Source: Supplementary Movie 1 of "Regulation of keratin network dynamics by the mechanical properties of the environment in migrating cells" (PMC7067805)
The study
The authors film single primary human epidermal keratinocytes (from neonatal foreskin), seeded sparsely so that they migrate spontaneously as individual cells. They use image analysis to measure movement of the keratin network in the reference frame of the cell, and compare cells on different surfaces.

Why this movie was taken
It is part of the basic description of keratin in a cell migrating on fibronectin-coated glass, with no patterning of the surface. The cell was transiently transfected with K5-YFP, a fluorescent keratin 5 that labels the keratin filament network. Left panel: bright field. Right panel: K5-YFP fluorescence (green) of the same cell. Laser confocal microscopy, 63x objective; in these recordings fluorescence was taken in a focal plane in the ventral (lower) part of the cell, which contains most of the keratin network. One image per minute; the printed clock runs from 0 to 29 min. Scale bar 10 µm.

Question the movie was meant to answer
How is the keratin network arranged in a migrating keratinocyte, and how, if at all, does it move and change in different parts of the cell as the cell migrates?

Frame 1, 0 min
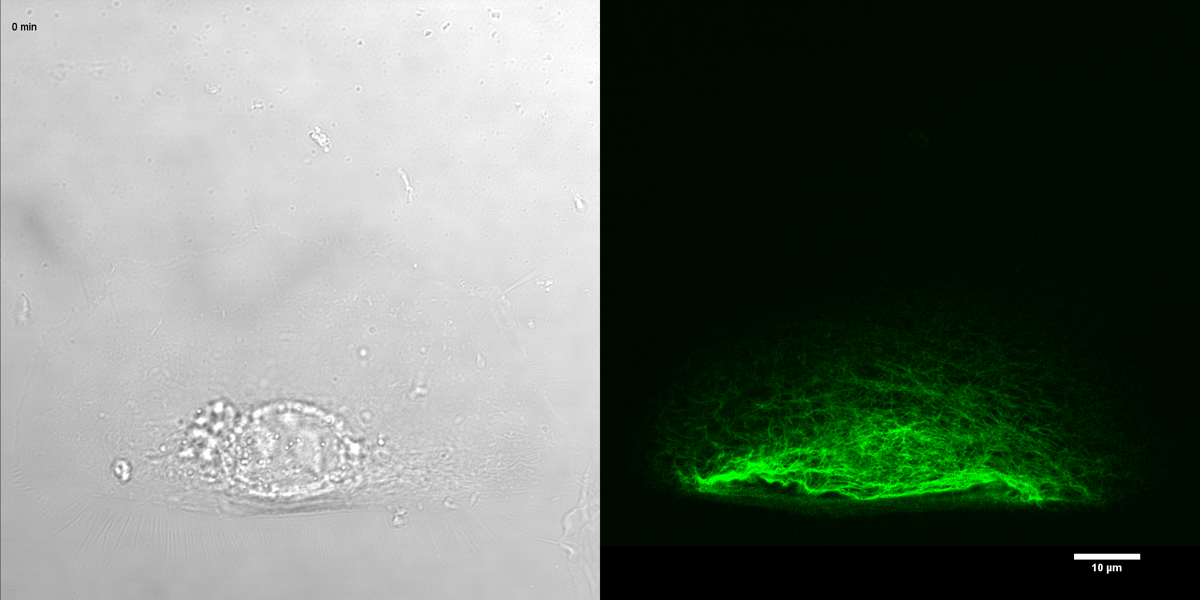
A single keratinocyte, already polarised, spreads as a broad, thin fan on fibronectin, with its nucleus and vesicle-rich thick body close to the presumed rear. Fine fibres splay from that margin onto the glass in bright field and look like retraction fibres, so the cell has probably been moving away from them, although one frame cannot prove direction.

In such cells, actin polymerisation and integrin adhesion extend the lamella, while actomyosin contraction pulls in the rear. Keratin 5 pairs with a type I partner, usually keratin 14, into apolar filaments that motors cannot use as directional tracks. The network must therefore be moved by actin flow, microtubule motors or cell deformation, and remodelled by assembly, bundling and disassembly. In other epithelial cells, keratin particles form near the periphery, move inward and join the network.

Here K5-YFP shows a graded network: thick, partly wavy cables lie along the rear, a dense mesh surrounds and underlies the nuclear region, and sparser, finer filaments fade into the lamella, leaving its outer part with little detectable keratin. The wavy stretches may be slack or buckled under rear contraction. The coming frames can test whether the network travels passively with the cell or also flows relative to it, differently at front, flanks and rear.

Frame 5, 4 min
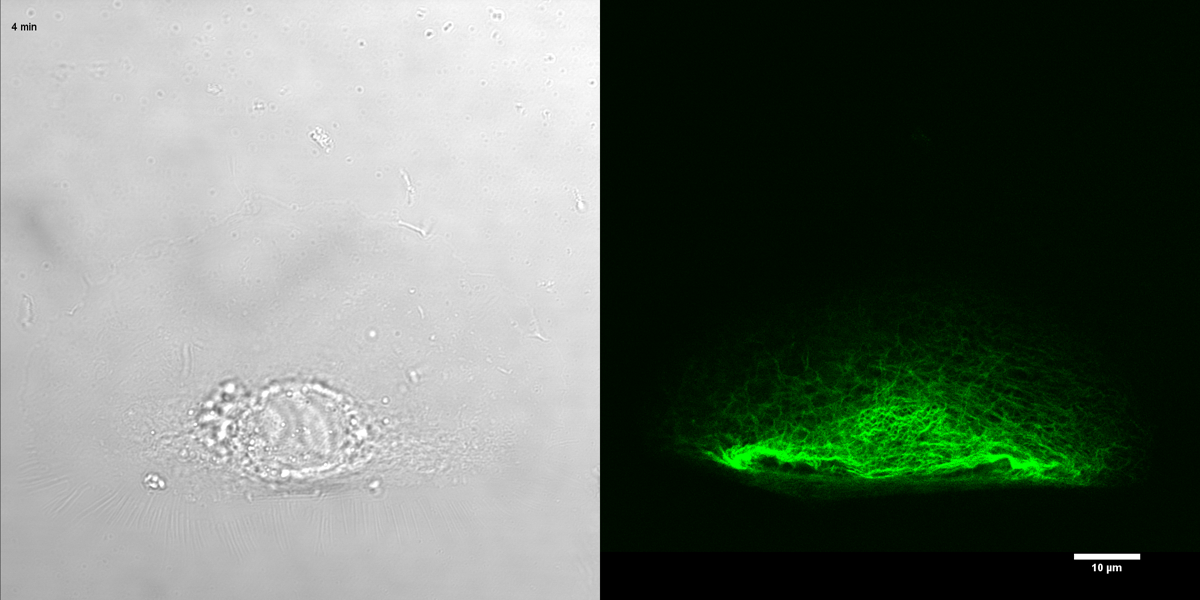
The keratinocyte is migrating away from its rear fibres, confirming the presumed direction: in four minutes the nucleus advances about 2.7 µm and the rear margin 2.5–4 µm, while debris ahead of the cell stays put. Fine fibres remain fanned on the glass behind it, which fits retraction fibres still held by old adhesions.

The keratin network does not travel as one piece. Rear cables keep up with the nucleus, but filaments just ahead of it hold still over the glass and those nearer the front slip rearward by about 0.5–1 µm. Relative to the cell, lamellar keratin is therefore already moving rearward, perhaps held by adhesions or carried by actin flow; neither is labelled.

One end of the rear cable is drawn about 3 µm forward and 4 µm inward and becomes more compact; the other end moves forward only. Actomyosin, which flows and contracts at the trailing edge of motile human keratinocytes (PMC10881163), is probably gathering these cables. No separate particles can be seen joining them, so this looks like rearrangement of existing filaments.

Around the nucleus the mesh resolves into clear loops and the lamellar filaments look fainter; a focus shift could explain both without assembly or loss.

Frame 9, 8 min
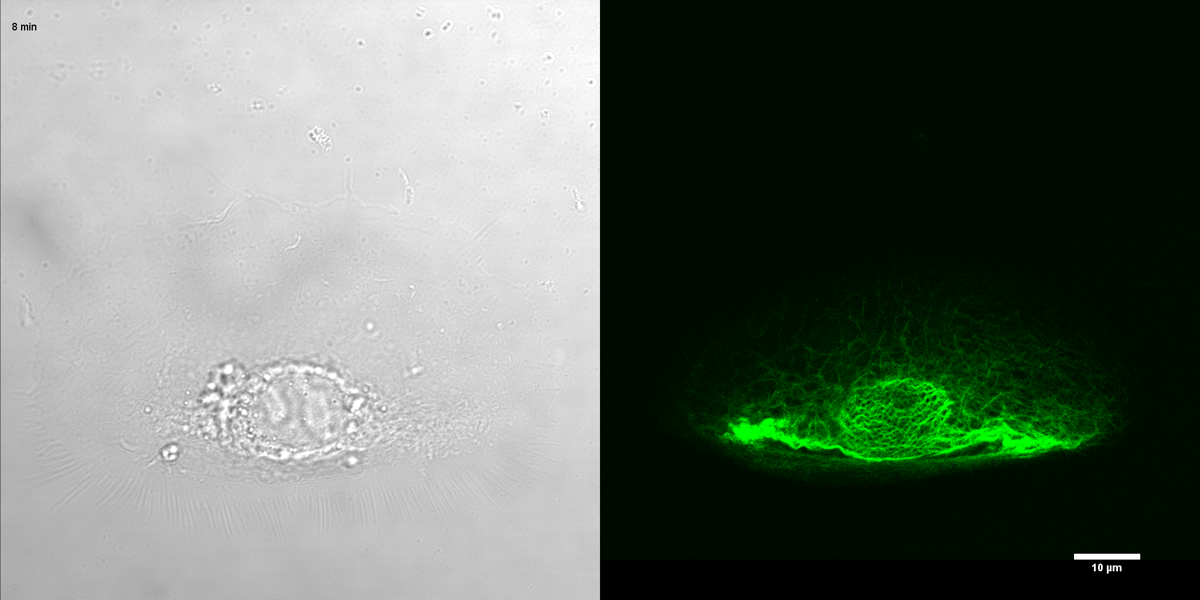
The keratinocyte keeps moving, its nucleus advancing about another 2.8 µm while the retraction fibres stay on the glass behind it. Both ends of the rear keratin are now being gathered. On the flank that was already yielding, the cable end moves about 3 µm forward and 1 µm inward, and loose strands merge into a compact clump. On the opposite flank the outer margin swings forward by about 5 µm and its cable end moves inward by 2–3 µm, so contraction probably acts across the whole rear. A cable curving behind the nucleus links the two sides and could spread rear tension, though the movie does not measure force.

An oval keratin mesh now matches the nuclear outline, suggesting a perinuclear cage, which in other cells is thought to couple to the nuclear envelope through plectin and nesprin-3, although a cage persists without plectin (PMC4805305). Individual loops of this mesh advance only about 1.2–1.4 µm, so the nucleus appears to slide over keratin below it. The mesh's emergence over 5–7 min, as lamellar filaments fade, is more likely a focal rise than new assembly.

The lamellar filaments still hardly move over the glass, while the outermost rim shows little keratin and no inward-moving particles can be resolved.

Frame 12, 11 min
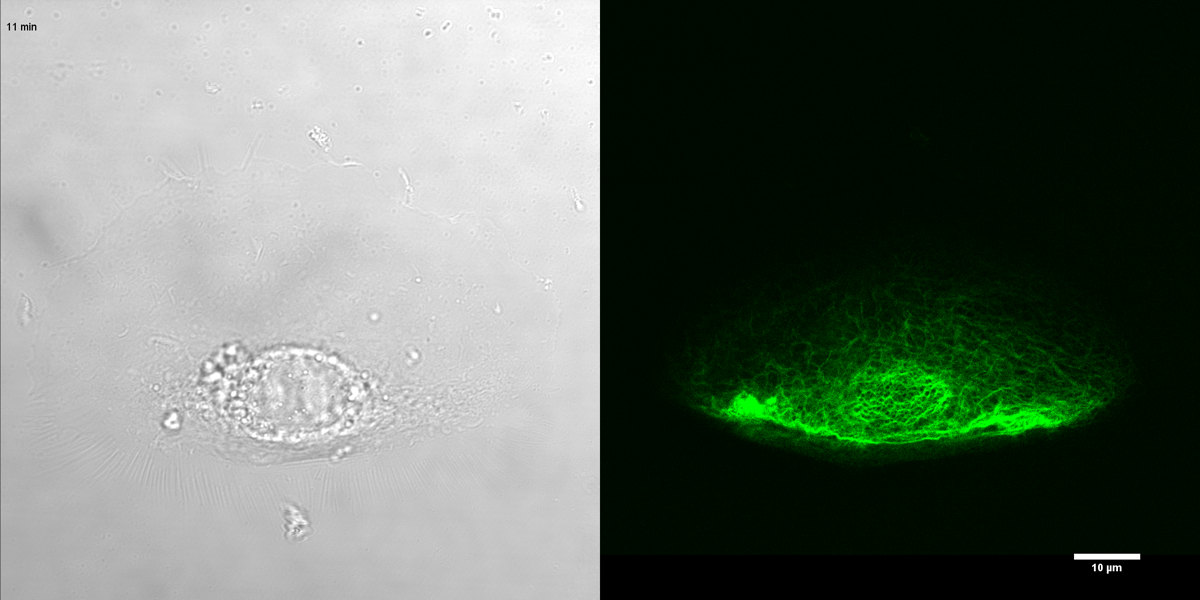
The keratinocyte advances on both margins: the front pushes about 5 µm into fresh territory, reaching debris that has not moved, while the nucleus and central rear cable follow by about 2.5 µm, slightly faster than before. The outermost rim still has no resolvable keratin filaments, so protrusion there is presumably driven by actin, with keratin trailing.

The rear network is not moving as a rigid block. The clump rounds up and moves forward about 3 µm, and the margin on its side nearly 4 µm. The opposite flank keeps pace: its margin and bundle swing forward about 3 µm and its slit narrows. Behind the nucleus the wavy cable partly straightens, so slack may be taken up as both flanks are hauled in, probably by actomyosin contraction.

The filaments ahead of the nucleus still advance less than 0.5 µm, so the nucleus and rear keep closing on them, and loops of the nuclear mesh again move only about half as far as the nucleus. Lamellar filaments brighten as the nuclear cage loses contrast. This reversal within minutes fits a focal shift, now back toward the ventral side. The debris drifting behind the cell carries no K5-YFP signal and need not be shed cytoplasm.

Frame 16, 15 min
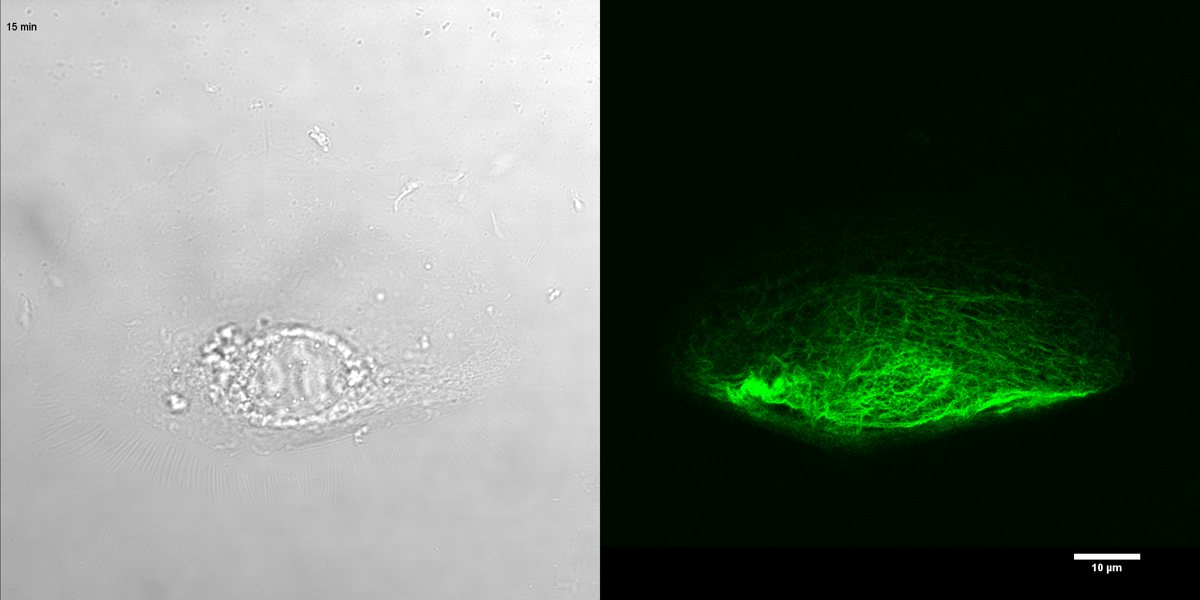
The keratinocyte is now hauling both flanks forward faster than the middle of its rear, so its back edge sharpens into a shallow V. The clump advances about 2.5 µm, matching the nucleus; the margin moves 2.5–3 µm on that side and nearly 4 µm on the opposite flank, but only about 1.8 µm at the apex, and a slit reopens between the apex and the clump's cable. Adhesions probably hold the apex while actomyosin pulls the rest.

The opposite flank's loose bundle swings forward and compacts into a narrow, nearly straight cable, which suggests tension. Between clump and nucleus the cable stays crinkled, so the slack I described earlier was taken up only in part of the rear.

In the lamella, from about 13 min, long keratin filaments become clearer, lying side to side ahead of the nucleus. They stay almost still over the glass, while fainter filaments nearer the front drift rearward at roughly 0.2 µm/min. Actin arcs flowing rearward could both align and carry them, but actin is unlabelled and a focal change could help to reveal them. The keratin zone also reaches about 6 µm farther forward; because its filaments do not move forward, keratin is probably being added at its front edge. The perinuclear mesh stays visible, lagging behind the nucleus.

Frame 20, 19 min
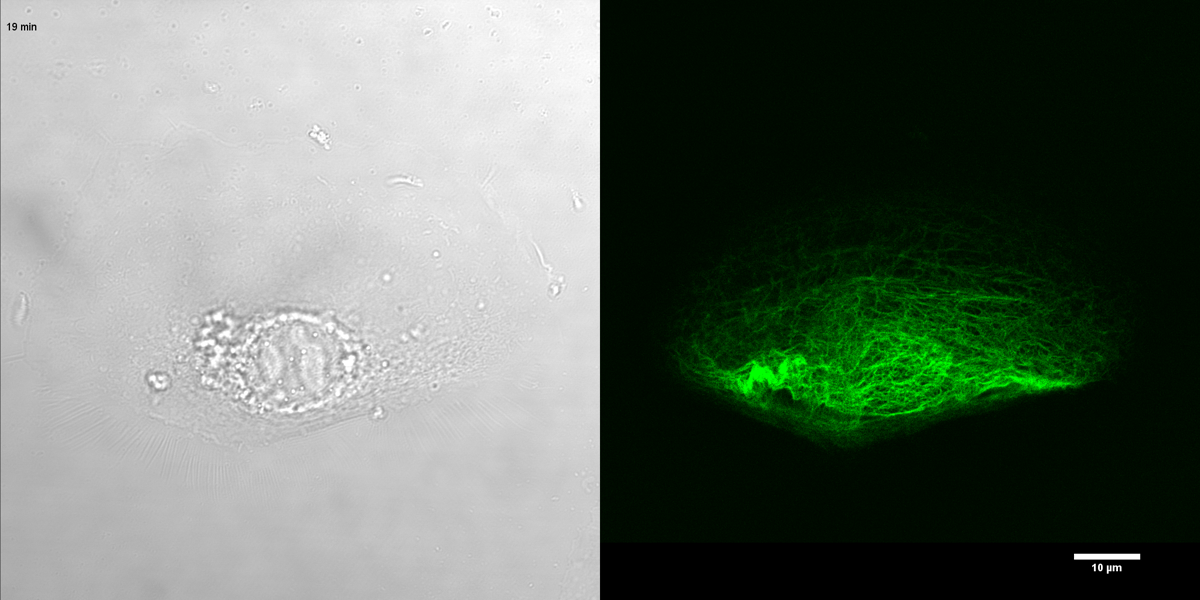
The keratinocyte keeps carrying its nucleus forward while its lamellar keratin stays nearly fixed over the glass, as it has since the start. The nucleus advances about 2.1 µm, the cable behind it 1.7 µm and its mesh 1.2–1.5 µm, but the long filaments ahead scarcely move, so the space between narrows. Relative to the cell these filaments therefore move rearward, probably because they are held in adhesion-linked actin or by hemidesmosome-like anchors as the nucleus catches up. Fainter filaments closer to the front even slip rearward over the glass, by about 1 µm. The keratin zone still reaches 2–3 µm farther forward, which transport of these filaments cannot explain, so network extension or new assembly is likely, with focus adding contrast.

The rear apex hardly moves, so the faint keratin zone between it and the nuclear mesh widens. On the clump's side, the keratin moves forward by nearly 2 µm and opens into zigzag folds as the slit behind it grows, suggesting compressed, buckled cables. The opposite bundle again moves about 2 µm forward, its tip draws inward and it loosens into strands, as slackening after partial detachment would do.

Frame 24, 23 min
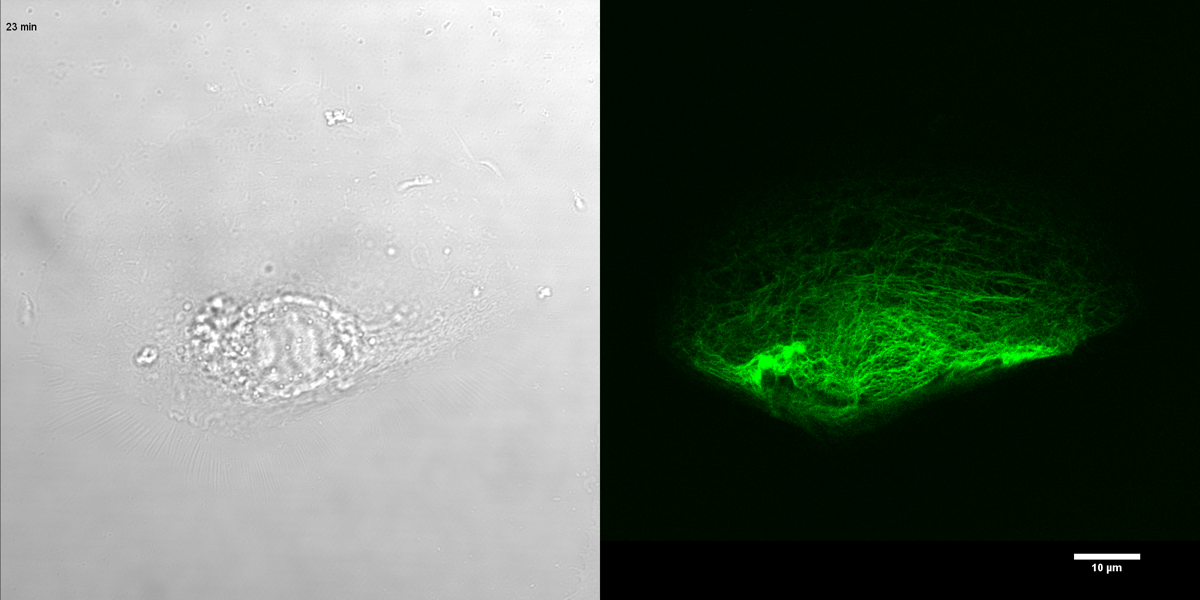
The keratinocyte is pulling in the flank opposite the clump, already the farther-retracted side, faster still: the bundle there advances about 4 µm, and its outer margin 5 µm, while it shifts 3 µm inward. The nucleus advances about 2.3 µm and the apex only 1–1.5 µm, so the rear tilts. The small body beside this flank comes too, so the cortex is probably retracting with the keratin after adhesions release. The bundle recompacts, so the loosening I described at 19 min was brief.

The long lamellar filaments again hold still over the glass as the nuclear mesh closes on them. Fainter filaments now appear several micrometres farther forward, over glass that the cell had not yet covered at 0 min. Since existing filaments there do not advance, new keratin has probably been added; focus could change contrast but would not readily produce this sustained spread. In scratch-wounded HaCaT keratinocytes, keratin filaments nucleate at new hemidesmosomes near the leading edge and stay attached (PMC7924876); no precursor particles are resolved here.

Behind the nucleus, strands converge on a cord bridging the mesh and a curved rear band, perhaps transmitting tension to the lagging apex. Debris ahead now shifts and tumbles as the advancing edge reaches and passes it, so it no longer serves as a fixed reference.

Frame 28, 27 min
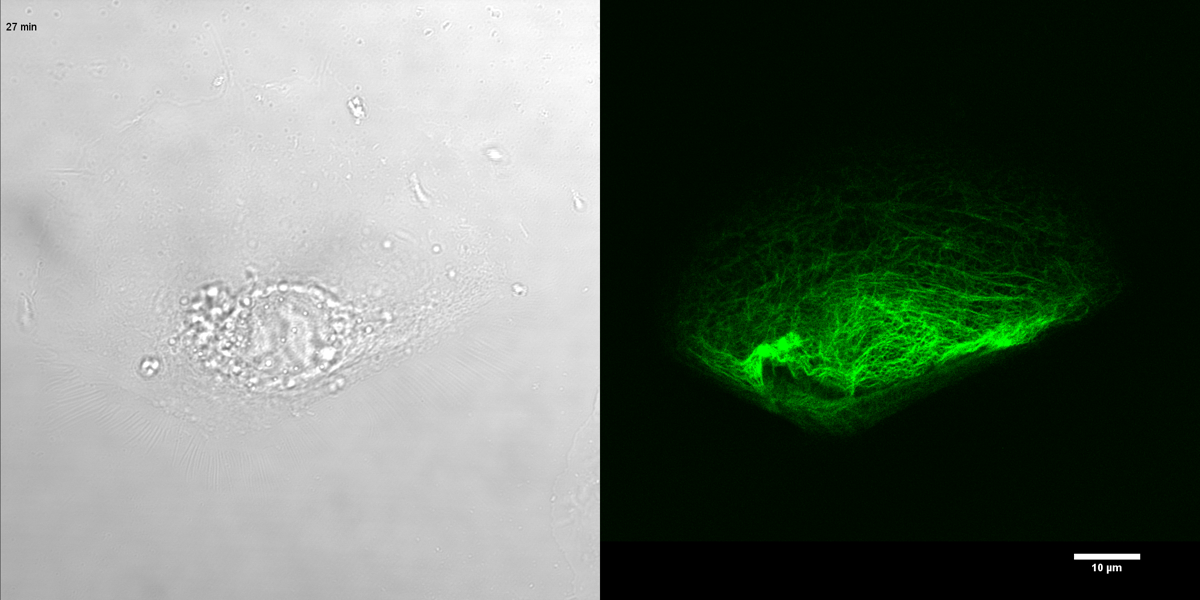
The keratinocyte is still releasing the flank opposite the clump, so its rear retracts unevenly. There the margin swings forward by about 5 µm at its outer end, the small body beside it moves roughly 4 µm inward, and fine retraction fibres now show on the glass it has left. The keratin bundle thickens and turns with the margin, most likely pulled along by contracting cortex, since existing cables gather without visible new assembly.

The clump moves about 1 µm, slightly less than the nucleus, while the margin behind it advances about 0.5 µm and the apex barely at all, probably because adhesions on this side still hold. As the nucleus advances about 1.5 µm with its mesh close behind, the slit behind the clump widens and the cord joining mesh to rear band stands out, consistent with tension, though not proof of it.

The mesh again closes on nearly stationary lamellar filaments, while faint keratin extends about 3 µm farther forward. Filaments throughout the lamella now move less than about 0.1 µm/min over the glass, so this reach again points to added keratin rather than forward transport; focus could contribute.

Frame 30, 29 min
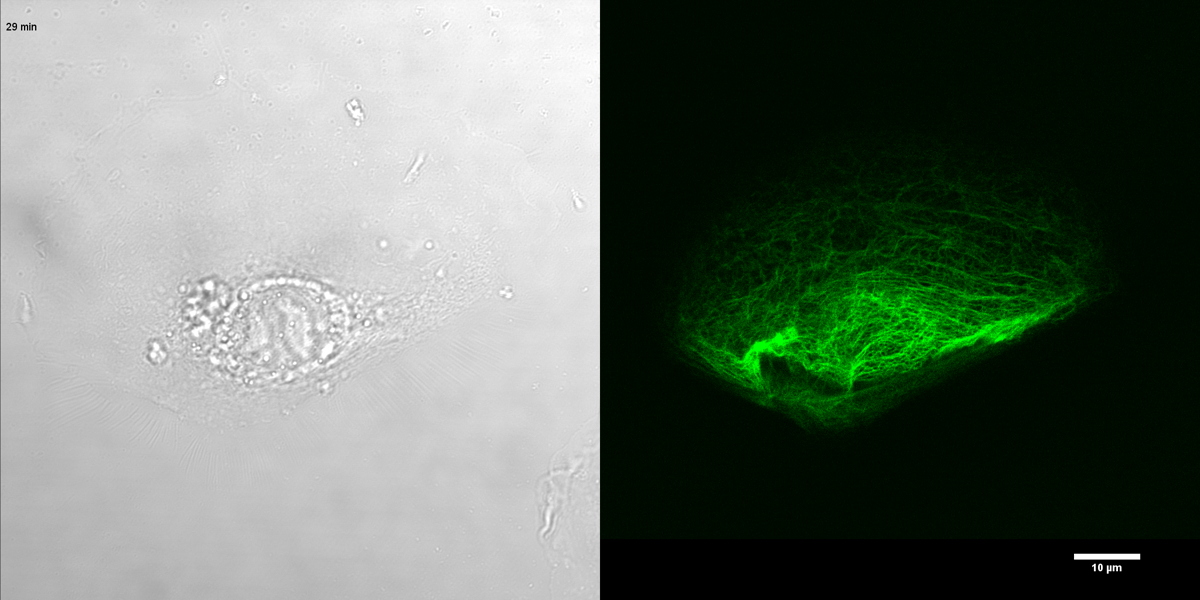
The keratinocyte slows but keeps retracting its rear unevenly. The outer margin of the flank opposite the clump swings a further 1–2 µm forward with its keratin bundle, and the small body beside it again moves inward by about 2 µm. The clump and the cord each move forward by about 0.8 µm, much like the nucleus, while the margin behind the clump is still and the apex advances about 0.5 µm or less. The slit beneath the clump therefore opens further into an arch, probably because the body pulls keratin away from a band that is still anchored. Another cell's edge, without detectable K5-YFP, has entered the field behind the far flank but does not touch this cell.

Ahead of the nucleus, the long filaments stay almost fixed over the glass as the nuclear mesh approaches. Loops and a round gap become clearer farther forward, perhaps through remodelling or a focal change.

Over the movie, keratin converges on the nuclear region in the frame of the cell: lamellar filaments move rearward as the cell passes over them, and the flank cables are hauled forward and inward, with the apex slowest late on. Meanwhile the keratin zone's front advances about 25 µm while its filaments do not, so keratin must be added there, although the assembly step is unresolved.

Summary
The migrating keratinocyte extends a lamella with a keratin-poor rim, moves its nucleus forward and hauls in its rear. This is presumably driven by unlabelled actomyosin and adhesions, while keratin forms a connected, deformable network. Over 29 min the nucleus advances about 17 µm, at 0.7 µm/min early and 0.4 µm/min late, leaving retraction fibres on the glass.

From 0 to 8 min both rear flanks retract; one gathers its cables into a clump, and an oval keratin mesh becomes visible at the nucleus. From 11 to 15 min the rear sharpens into a V, as the apex begins to lag. Throughout, lamellar filaments stay nearly fixed over the glass, the outermost often slipping rearward, while the nucleus and its mesh close on them. After 19 min, the flank opposite the clump, already ahead, swings in strongly, its bundle briefly loosening and then recompacting. By 29 min the apex has almost stopped, and a keratin-poor slit opens into an arch between the clump and the rear band, beside a cord.

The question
The movie answers much of it. The arrangement is clear: thick cables at the rear, mesh around the nucleus (best at 8 min), finer lamellar filaments and an outer rim without resolvable keratin.

The network moves differently by region. Over the glass, lamellar filaments are almost still or drift rearward by up to about 0.3 µm/min, the mesh advances more slowly than the nucleus (about half as fast until 15 min), and rear cables move as fast as the nucleus or faster. In the frame of the cell, lamellar keratin therefore moves rearward from the first minutes onward and flank keratin moves inward and forward, converging on the nuclear region. A companion recording of another cell, with labelled actin, shows the same nearly still lamellar keratin and advancing rear.

The front of the keratin zone nevertheless advances about 25 µm, onto ground the cell had not covered at the start. Transport of existing filaments cannot explain this, so keratin must be added at the front. Focus changes and unresolved precursors leave the assembly step, disassembly and the driving force unsettled.

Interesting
First, an apex that lags from about 15 min while a cord persists beside an opening arch could mean that keratin links the nuclear region to an anchored rear. I am moderately sure of the geometry but unsure of tension. Laser-cutting the cord and measuring recoil, with labelled paxillin and integrin β4, would test it.

Second, lamellar filaments and a round keratin-poor gap ahead of the nucleus stay nearly fixed over the glass, the gap from 23 to 29 min. Hemidesmosomes, where keratin nucleates and stays anchored in migrating HaCaT keratinocytes (PMC7924876), could hold the filaments; the gap may surround an adhesion or a vesicle. I am confident that the filaments are still, but not of the anchor. Integrin β4 imaging and photobleached marks on keratin would test it.

Third, the margin of the flank opposite the clump travels farther, about 28 µm against 18 µm, tilting the rear. The cell may be starting to turn, with the compact clump marking the slower side, or the clump may be an overexpression artefact. I am confident of the asymmetry but not its meaning. Longer tracking, endogenously tagged K5 and local myosin inhibition would help.

